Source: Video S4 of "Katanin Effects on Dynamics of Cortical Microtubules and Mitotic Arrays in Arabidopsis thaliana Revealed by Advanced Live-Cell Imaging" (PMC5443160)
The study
The authors film microtubules in living cotyledon and petiole epidermal cells of Arabidopsis seedlings, comparing wild type (Col-0) with ktn1-2, a mutant lacking the microtubule-severing enzyme KATANIN 1, in interphase and dividing cells.

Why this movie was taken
It is the wild-type (Col-0) reference recording for the preprophase band (PPB), a ring of cortical microtubules formed before division. Microtubules carry GFP-TUA6 (tubulin), shown in greyscale; brighter means more labelled tubulin. It is a single-panel spinning disc 2D time lapse of 7-10 day old seedling epidermis at low laser power. The paper follows one cell with a PPB; the bright elongated band at the centre of the first frame is probably it, but the frames do not label it. The clock reads 0 to 01:41:57, apparently h:min:s, about 1 min per frame over 103 frames. Scale bar 10 µm.

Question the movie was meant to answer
How does the microtubule array of a wild-type cell with a PPB change over time, if at all, and with what timing?

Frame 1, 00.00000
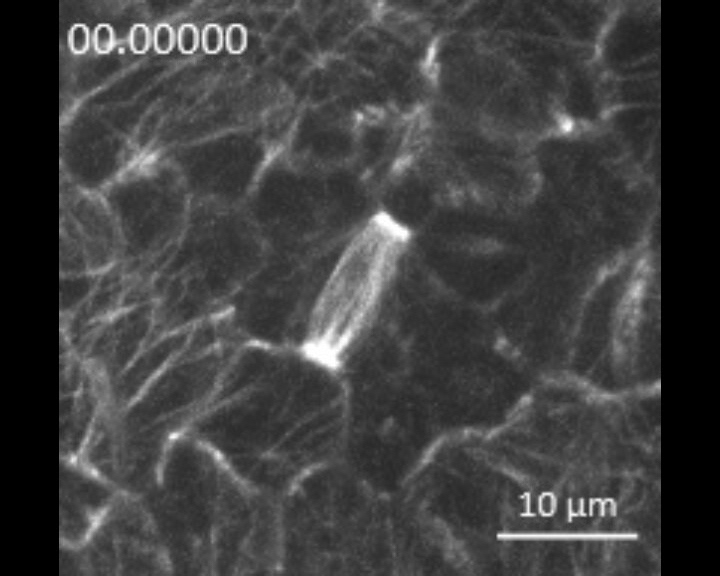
The cotyledon and petiole epidermis here holds mostly interphase cells, whose cortical microtubules form loose arrays beneath the plasma membrane, and at least one cell preparing to divide. GFP-TUA6 marks tubulin, so brightness reports how densely microtubules are packed. In plant cells, cortical microtubules are known to gather before mitosis into a preprophase band (PPB), a ring around the nucleus that marks where the new wall will join the mother wall. The ring normally disassembles as the spindle forms, and a phragmoplast later builds the cell plate toward that site. Katanin severs microtubules, allowing arrays to be pruned and realigned; this wild-type cell sets the timing against which ktn1-2 can be judged.

The central cell has already concentrated its microtubules into a band about 10 µm long and 3–4 µm wide, made of roughly parallel bundles spanning the cell. Its ends are brightest, probably because the ring turns down the side walls there and is viewed edge-on. Those broad ends at the cell edges argue against a spindle. The cortex flanking the band is almost empty, while neighbours keep dispersed interphase filaments, so the PPB is probably well advanced. A second cell, cut off by the edge of the view, also holds a dense curved bundle just inside its wall; too little of it shows to tell what array it belongs to. No spindle is visible, and the nucleus cannot be resolved, so the central cell's exact stage remains uncertain.

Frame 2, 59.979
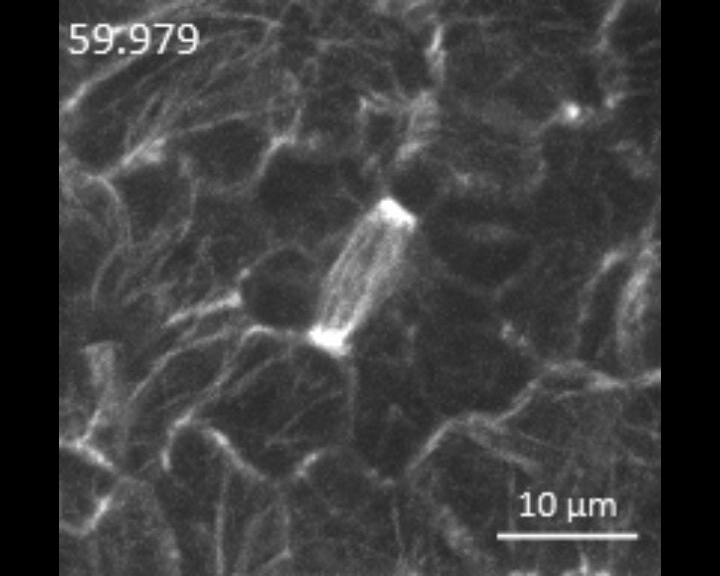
The preprophase band (PPB) persists without visible narrowing, breakdown or spindle replacement. The clock most naturally reads about 60 s, one frame interval, so this is a short test of stability. The ring keeps its length, width and orientation relative to its neighbours, and its small displacement is shared by the surrounding cells, so it is tissue drift rather than band migration.

Inside the band the bundles have changed: the clear gap near the lower end is less distinct and several finer parallel strands now cross the ring. Microtubules are known to turn over within a lasting PPB, so filaments are probably growing, shrinking and being severed while the overall ring holds. Severing itself cannot be seen here.

In neighbouring interphase cells, fine filaments differ while thicker bundles persist. The arc now outlining the dark area beside the band is probably peripheral microtubules, but a focus shift could have revealed it, and may explain some other differences. I see no sign of mitotic entry.

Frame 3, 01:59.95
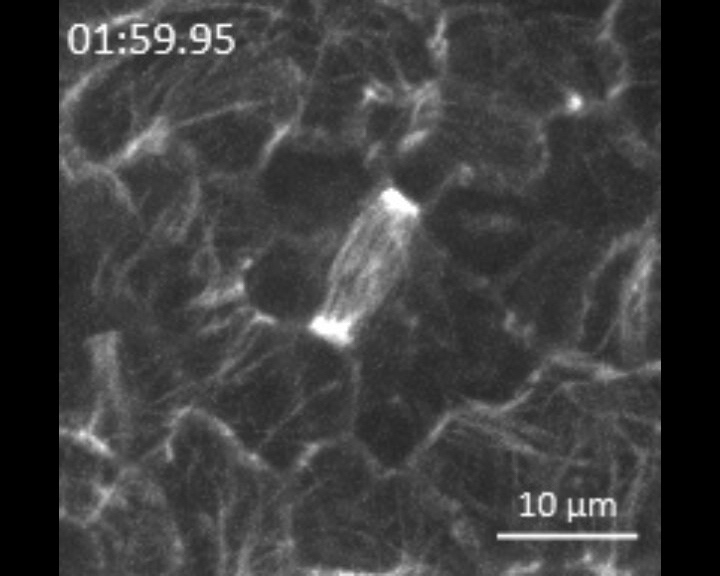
The PPB is still being maintained two minutes in, holding its length of about 10 µm, its orientation and its dense ends at the side walls, while its microtubules keep rearranging. The two separate bundle groups with a dimmer lane between them have given way to a more evenly filled, slightly bowed face, with finer strands across the middle and a less sharply defined flank away from the dark area. Growth, shrinkage and rebundling within the ring probably explain this, although a small focus change could contribute. The band shows no sustained narrowing or loss, and I see no spindle.

The neighbouring interphase cell changed its microtubules more obviously: the long bundle reaching the dark area is now shorter and splayed, with strands angling away from it. Its cortex has no comparable ring holding a fixed position. The arc around the dark area has largely faded, so it was either short-lived or only briefly in focus, and says little about PPB progress.

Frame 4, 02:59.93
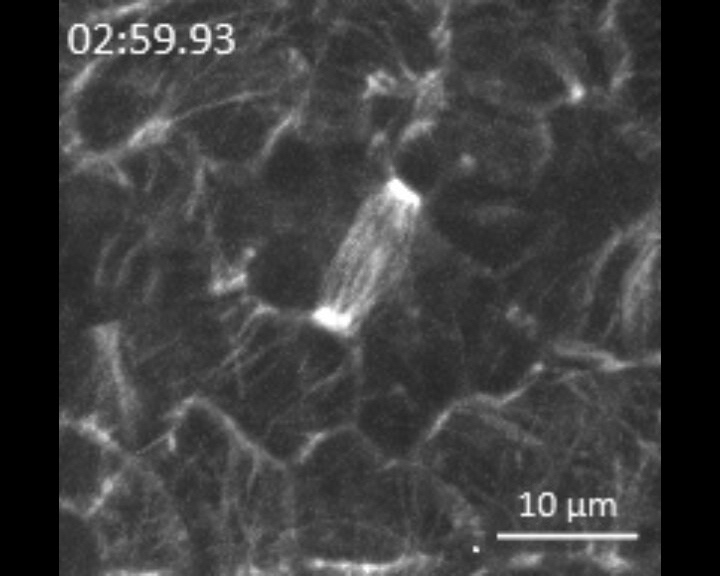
The preprophase band (PPB) is still in its maintenance phase at three minutes, with its microtubules rearranging inside a stable outline. It keeps its length, width and orientation, and its dense ends stay at the side walls; its slight shift is shared with neighbouring cells. The distinct strand along the flank facing the dark area has blurred into finer, fainter filaments, while a stronger bundle now runs from the lower end into the middle of the ring. Microtubule turnover and rebundling probably account for this redistribution, though a slight focus change could soften one flank. Evenness across the ring therefore looks transient, not a step in maturation.

In the neighbouring interphase cell, the splayed bundle beside the dark area has shortened further to a compact stub, consistent with depolymerization of its outer strands or their leaving focus. The PPB shows no net loss, and no spindle has appeared, so mitotic entry is not evident.

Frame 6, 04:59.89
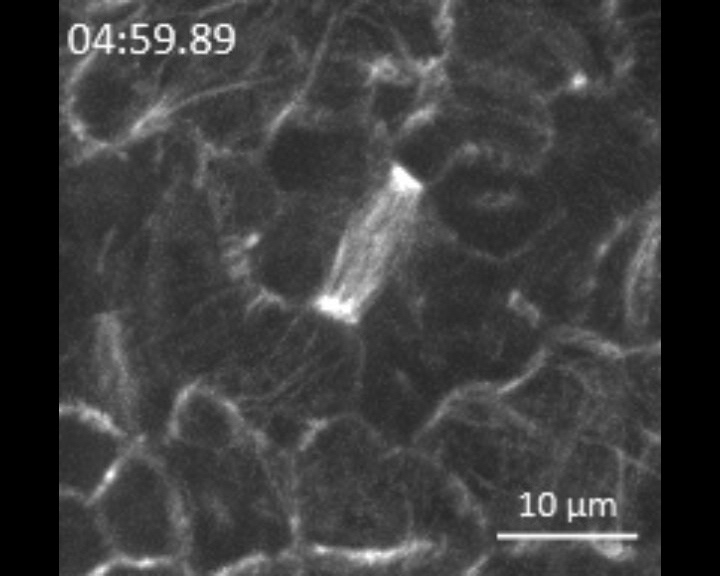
The wild-type cell still maintains its preprophase band (PPB) at five minutes, with no sign of the ring giving way to a spindle. The band stays about 10 µm long with the same orientation, anchored at both side walls, and it drifts only as the surrounding tissue does. Within it, the bundle that ran from the lower end into the middle lasts another minute, then loses prominence, while strands along the flank facing the dark area sharpen again. This reversal fits continued turnover and rebundling, though focus may contribute. The slightly straighter flank is too small a change to count as narrowing.

In the interphase cells below, surface filaments have faded while the outlines of the cells have sharpened, probably because the optical section now lies deeper rather than because cortical arrays have disassembled. The nearby stub now appears as several short strands, so its earlier shortening is weaker evidence for depolymerization than I suggested.

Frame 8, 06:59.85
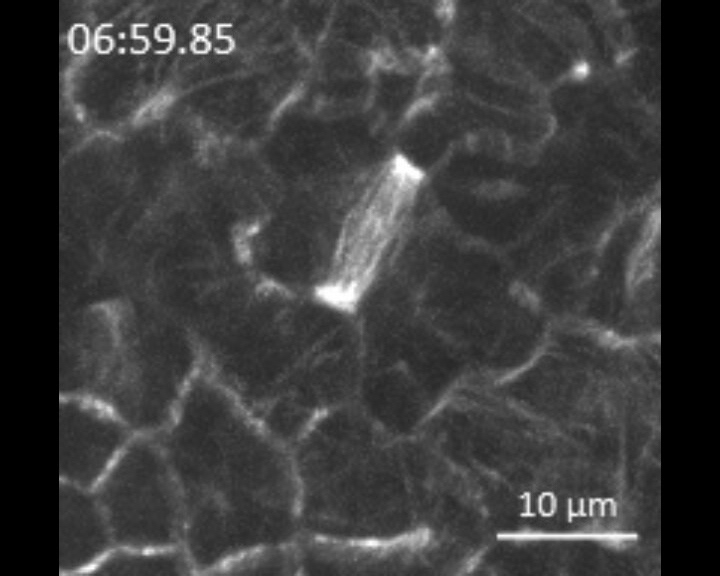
The wild-type cell is still holding its preprophase band (PPB) at seven minutes, with the ring's length, orientation and dense ends at both side walls unchanged. Its face looks hazy and fairly even at six minutes, then separates a minute later into discrete longitudinal bundles, with a bowed strand on the flank facing the dark area and a fainter one lying just outside the opposite flank. Microtubule turnover and rebundling probably continue, but a focus shift could also sharpen the strands. The outlying strand is too faint to tell whether it is joining the ring or being lost from it, so I do not count this as narrowing or breakdown. No spindle is visible.

In the interphase cells below, rounded edges have become angular outlines meeting at clear junctions while surface filaments fade, which strengthens the case for a deeper optical section. The short strands across the dark area now form a more continuous patch, again without clear evidence of net depolymerization.

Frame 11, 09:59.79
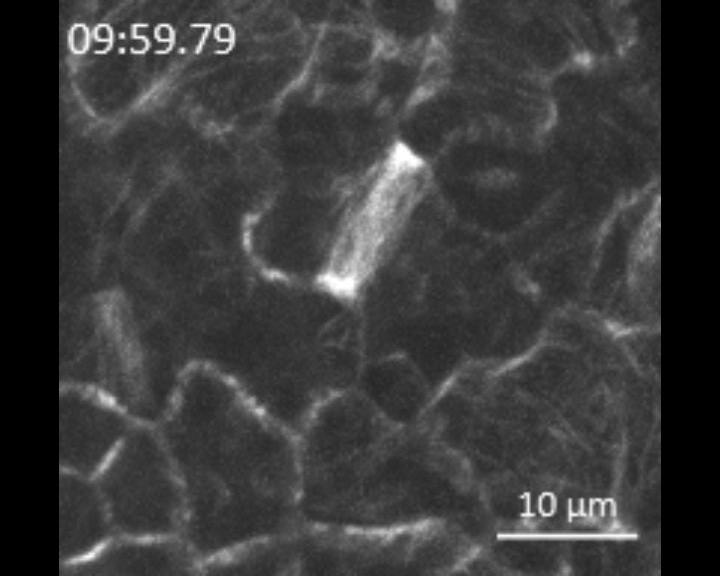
The wild-type cell is still maintaining its preprophase band (PPB) at ten minutes, with length, orientation and dense wall-facing ends unchanged and no spindle visible. Its bundles keep reorganizing: at nine minutes a darker lane splits the flank away from the dark area, and a minute later the core is more evenly filled, with looser strands along both flanks. The dense core now spans about 2.7 µm, against roughly 3.5 µm over the first eight minutes. That could be an early step of PPB narrowing or simply rebundling into the middle, since outlying strands remain on both sides.

The arc around the dark area has become nearly continuous and runs into the PPB's lower end. It therefore probably marks microtubules along the dividing cell's own side wall, with the dark area its interior; the broken patches I assigned to a neighbour's stub more likely belong to this edge, brought into view by a deeper section.

Beyond it, a faint band of parallel filaments about 8 µm long, hazily visible since about one minute, stands out more clearly. This could be a wall array seen obliquely or another early PPB; I cannot yet tell.

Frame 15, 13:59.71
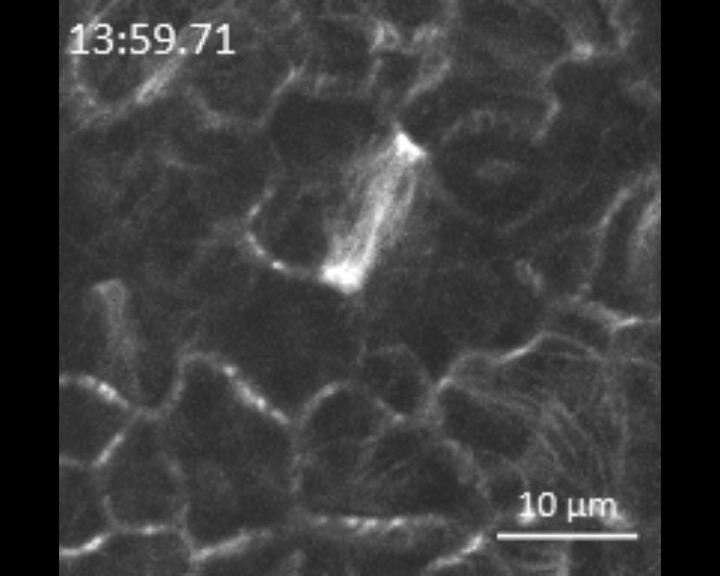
The wild-type cell is still maintaining its preprophase band (PPB) at 14 minutes, keeping its length, orientation and dense ends at both side walls, with no spindle visible. Internally the ring keeps changing from minute to minute: bundles separated by darker lanes merge into a denser core, split into bowed strands, then leave one central bundle with a hazier flank toward the dark area. Through all this the core stays about 2.5 µm wide, below the 3.5 µm of the first eight minutes but not tightening further. Turnover and rebundling probably explain the exchange of bundles; whether the denser core is a step of maturation or a change of focus remains open.

The arc has thinned into a beaded line that now continues faintly toward the upper neighbouring walls, strengthening the view that it is the dividing cell's own side wall. Its beads probably reflect sparse microtubules crossing the optical section.

The distant faint band has narrowed and lost some of its distinct filaments, but it keeps its length and its denser end, so an obliquely viewed wall array and a second PPB both remain possible. Fine cortical filaments are clearer in some lower interphase cells, through rearrangement or a shallower section.

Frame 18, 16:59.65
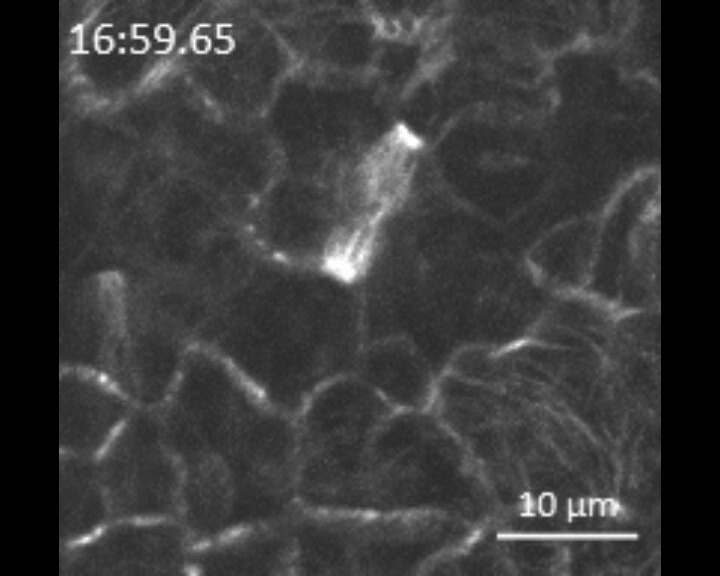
The wild-type cell is still maintaining its preprophase band (PPB) at 17 minutes: both wall-facing ends stay dense, their separation and orientation hold, and no spindle is visible. Between them, bowed strands separate along both flanks at 15 minutes, then the flank toward the dark area blurs. By 17 minutes the lower half shows several short parallel bundles fanning from its end, the upper half is hazier, and the middle is thinner. Bundle turnover probably contributes, but a deeper section could also trim the ring's outer face while leaving its side-wall parts bright, so I would not call this thinning narrowing or breakdown unless it persists.

Supporting a deeper section, faint wall-like lines now run from both PPB ends on the side away from the dark area, probably marking the dividing cell's border with its neighbours. In the interphase cell at lower right, long curved cortical microtubules become more numerous, through rearrangement or because its surface lies at a different depth.

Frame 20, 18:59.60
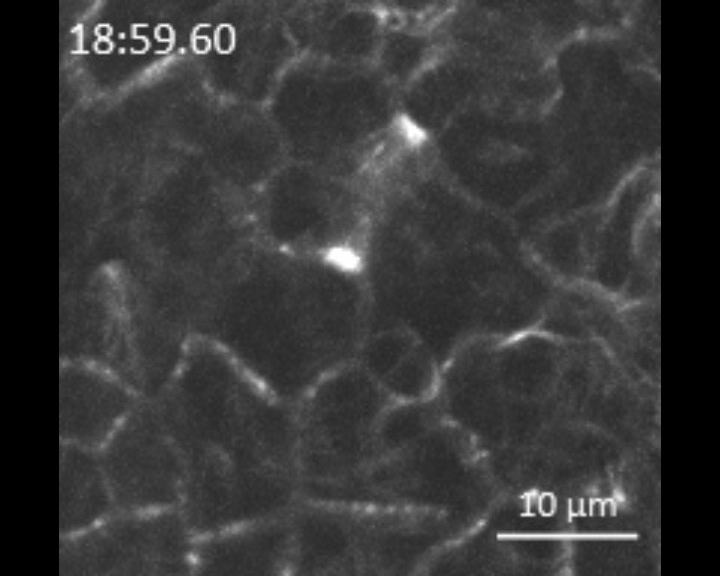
The preprophase band (PPB) probably remains intact, with the optical section now passing below its outer face and cutting the ring at the two side walls. Between 17 and 18 minutes the longitudinal bundles joining the ends give way to haze and a few short strands, and they stay faint at 19 minutes. Both ends remain dense and about 10 µm apart, with the lower one now a compact patch.

The interphase cell at lower right loses its long curved cortical microtubules in the same minute, while wall outlines persist. Such simultaneous loss in a cell without a PPB favours a deeper section over breakdown of the ring. So although the thinning I said to watch has persisted, it is not good evidence for disassembly. Some real loss from the outer face remains possible; fading of the side-wall ends would be stronger evidence. No spindle or clear nuclear outline appears between them, so mitotic entry is still not evident.

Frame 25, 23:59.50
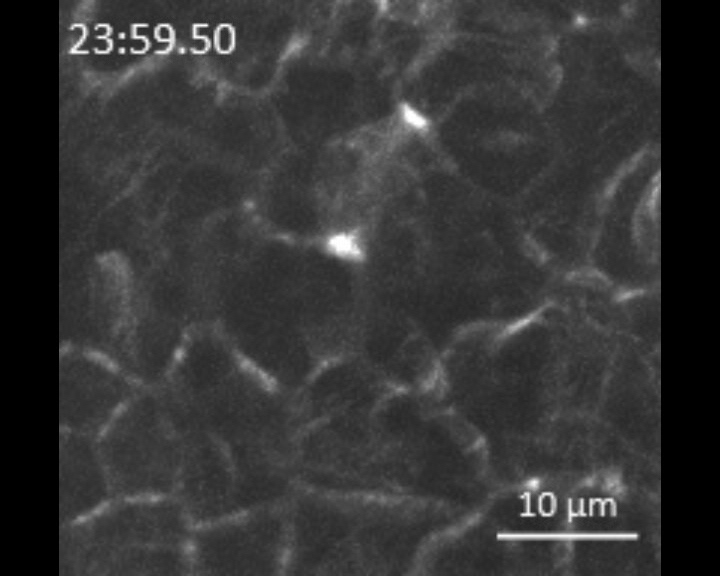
The wild-type cell still holds its preprophase band (PPB) at 24 minutes: both side-wall ends remain dense and about 10 µm apart, so the test for disassembly I set earlier is not met. The face between them has changed. The narrow haze spreads gradually toward the dark area, from about 21 minutes, into a broad, faint veil with fine strands fanning from the upper end, while the lower end grows short tufts pointing inward. These may be sparse microtubules linking the cortical ring to the cell interior; in other plant cells, microtubules do bridge the PPB and nucleus and gather around the nucleus before mitosis. Loosened microtubules of the outer face, or free tubulin in cytoplasm, would look similar.

Fine cortical filaments return in the lower-right and upper-left interphase cells without the PPB's long bundles reappearing, which slightly weakens my view that depth alone explains their loss. No nuclear outline or bipolar spindle is evident, so mitotic entry remains unproven.

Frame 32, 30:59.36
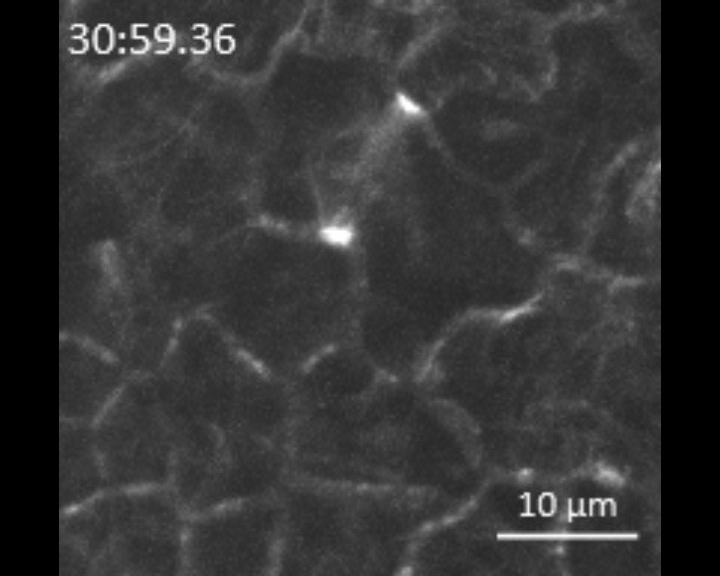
The wild-type cell still maintains its preprophase band (PPB) at 31 minutes, and its microtubules are probably packing more tightly at the side walls. The ends stay dense and 10–11 µm apart, but the lower one loses its inward tufts within two minutes and stays compact. Both wall patches are now about 2–2.3 µm wide, against 3 µm at the start. PPBs are known to narrow progressively as they mature (PMC7296145), which would produce this; a different depth could also trim the ends, so I hold it as likely rather than shown.

The veil I described between the ends draws into a narrower column by about 26 minutes. From about 30 minutes, thin strands bow out from it toward the dark area, partly enclosing a clearer patch. These could be microtubules passing along a nuclear surface or bridging to it, or cortical strands of the ring's other face. The outline is incomplete, so it does not establish a nucleus.

Walls extending from both ends show more clearly midway, supporting the ring's position across one cell. No spindle is visible.

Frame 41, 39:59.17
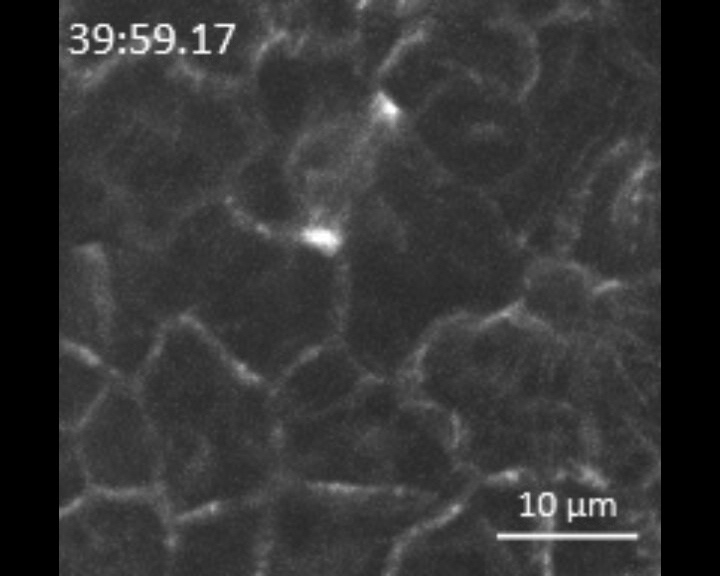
The cell still holds its preprophase band (PPB) at 40 minutes, and microtubules probably now outline its nucleus. From about 36 minutes, the strands bowing toward the dark area join into a rounded shell, about 6 µm across and fainter than the PPB, around a dimmer interior. Its outline changes between minutes, briefly shrinking to a smaller beaded loop, but the shell persists, which favours perinuclear microtubules over stray cortical strands. In other plant cells, microtubules growing between nucleus and cortex become denser on the nuclear envelope as the PPB matures (PMC1087477), and spindle assembly starts before the PPB breaks down (PMC4410512); here a deeper section could equally be exposing an older array, since lower neighbouring walls also sharpen. The shell lies mostly to one side of the line between the PPB ends, so its identity remains provisional.

Both ends stay dense and 10 µm apart, with fine strands linking them to the shell. The upper wall patch has narrowed further, to below 2 µm, while the lower holds at about 2.3 µm apart from a fluctuating fringe, so tighter packing at the side walls remains likely. No bipolar spindle is visible.

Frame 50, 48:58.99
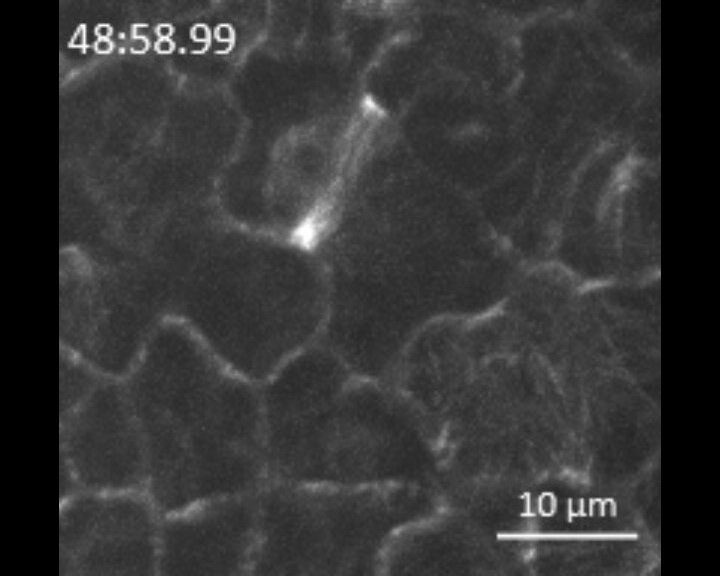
The wild-type cell still holds its preprophase band (PPB) at 49 minutes, and long bundles again join its two side-wall ends. After a short strand from the lower end at 42 minutes fades, a hazy column straightens by 46 minutes and resolves into parallel bundles by 48–49. Their return argues against the earlier thinning being the start of breakdown. The section may have reached another face of the ring, or microtubules may have rebundled there. Neighbouring walls and fine cortical filaments sharpen in different cells, so no single depth shift explains everything.

The ring is now probably narrower than at the start. Its main bundles occupy about 2–2.5 µm, against 3–4 µm, and both wall patches are about 1.7 µm wide, against 3 µm, while the ends remain 10–11 µm apart. Narrowing is a known step of PPB maturation; because the face and the side walls agree, a changed view alone is a less likely explanation, although a faint fringe remains.

The perinuclear shell persists beside the band, its wall looking thicker around a smaller dim centre. That supports a nucleus with microtubules around it, though an off-centre section could look similar. No bipolar spindle is visible.

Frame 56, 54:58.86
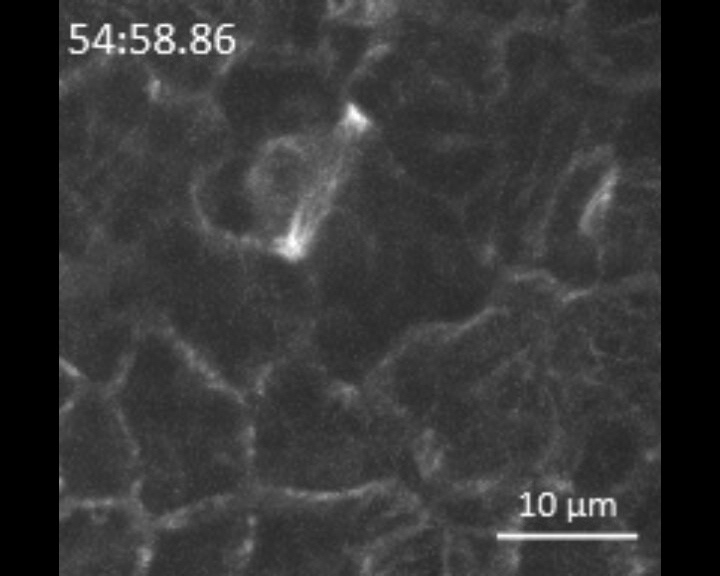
The wild-type cell still maintains its preprophase band (PPB) at 55 minutes, with microtubules around its probable nucleus now more clearly linked to the ring. The shell resolves into a thin rim about 5 µm across around a dim centre, and from about 51 minutes faint strands arch from it to the PPB's upper end. This recurring link strengthens the perinuclear reading; in other plant cells, microtubules joining nucleus and PPB are thought to hold the nucleus at the centre of the ring (PMC1087477). The shell shows no poles, so spindle formation is not evident.

Between its dense ends, still about 10 µm apart, the ring's face parts into two bundles around a dark lane at 51–53 minutes, then softens, leaving bundles fanning from the lower end. The pair together spans about 2.5–3 µm, slightly more than at 49 minutes but less than the 3–4 µm at the start, and both wall patches stay narrow at 1.5–1.9 µm. The narrowing I inferred therefore largely holds, while bundles within the ring keep exchanging. Some of the softening may be focus, since the wall below the PPB and the lower-right cell's fine filaments also fade.

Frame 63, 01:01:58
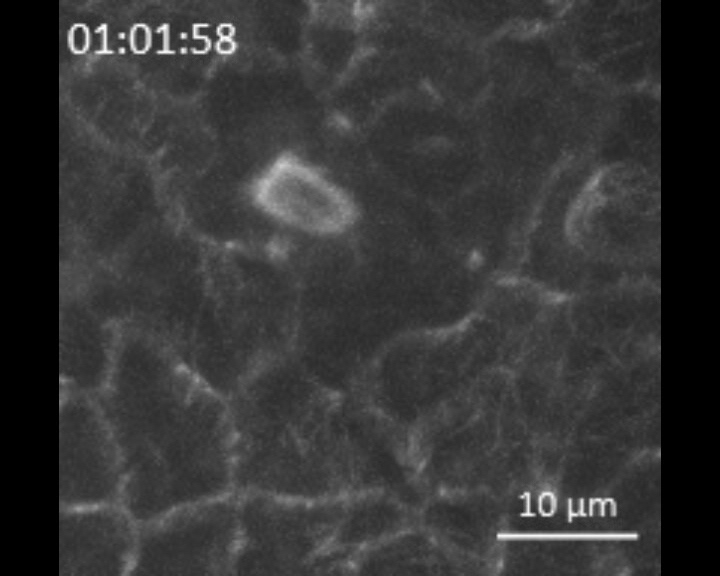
The cell has now left its long PPB stage and is entering mitosis: it dismantles the preprophase band (PPB) while building a probable prospindle around the nucleus. Long bundles still join the side walls at 57 minutes. By 58 the middle has thinned, by 60 only short remnants reach inward, and by 62 both ends are faint, having lost most of their signal in the last two minutes. This meets the test for disassembly I set earlier, and neighbouring walls stay visible, so focus alone cannot explain it.

Meanwhile the perinuclear shell brightens, then becomes an angular cage about 7 by 4 µm, its long axis roughly perpendicular to the ring. Tubulin released from the PPB probably feeds it, though the movie cannot trace that. The shell also moves into the PPB plane: its far edge shows beyond the ring by 57–58 minutes, and its centre shifts from about 1.5 µm to one side at 58 to the plane itself at 62. Microtubules joining nucleus and PPB are thought to centre the nucleus on the ring in other plant cells (PMC1087477); here the shift comes as the ring is lost, so spindle reshaping could contribute.

The dim core and blunt ends suggest a prospindle rather than a mature spindle; nuclear envelope breakdown cannot be judged.

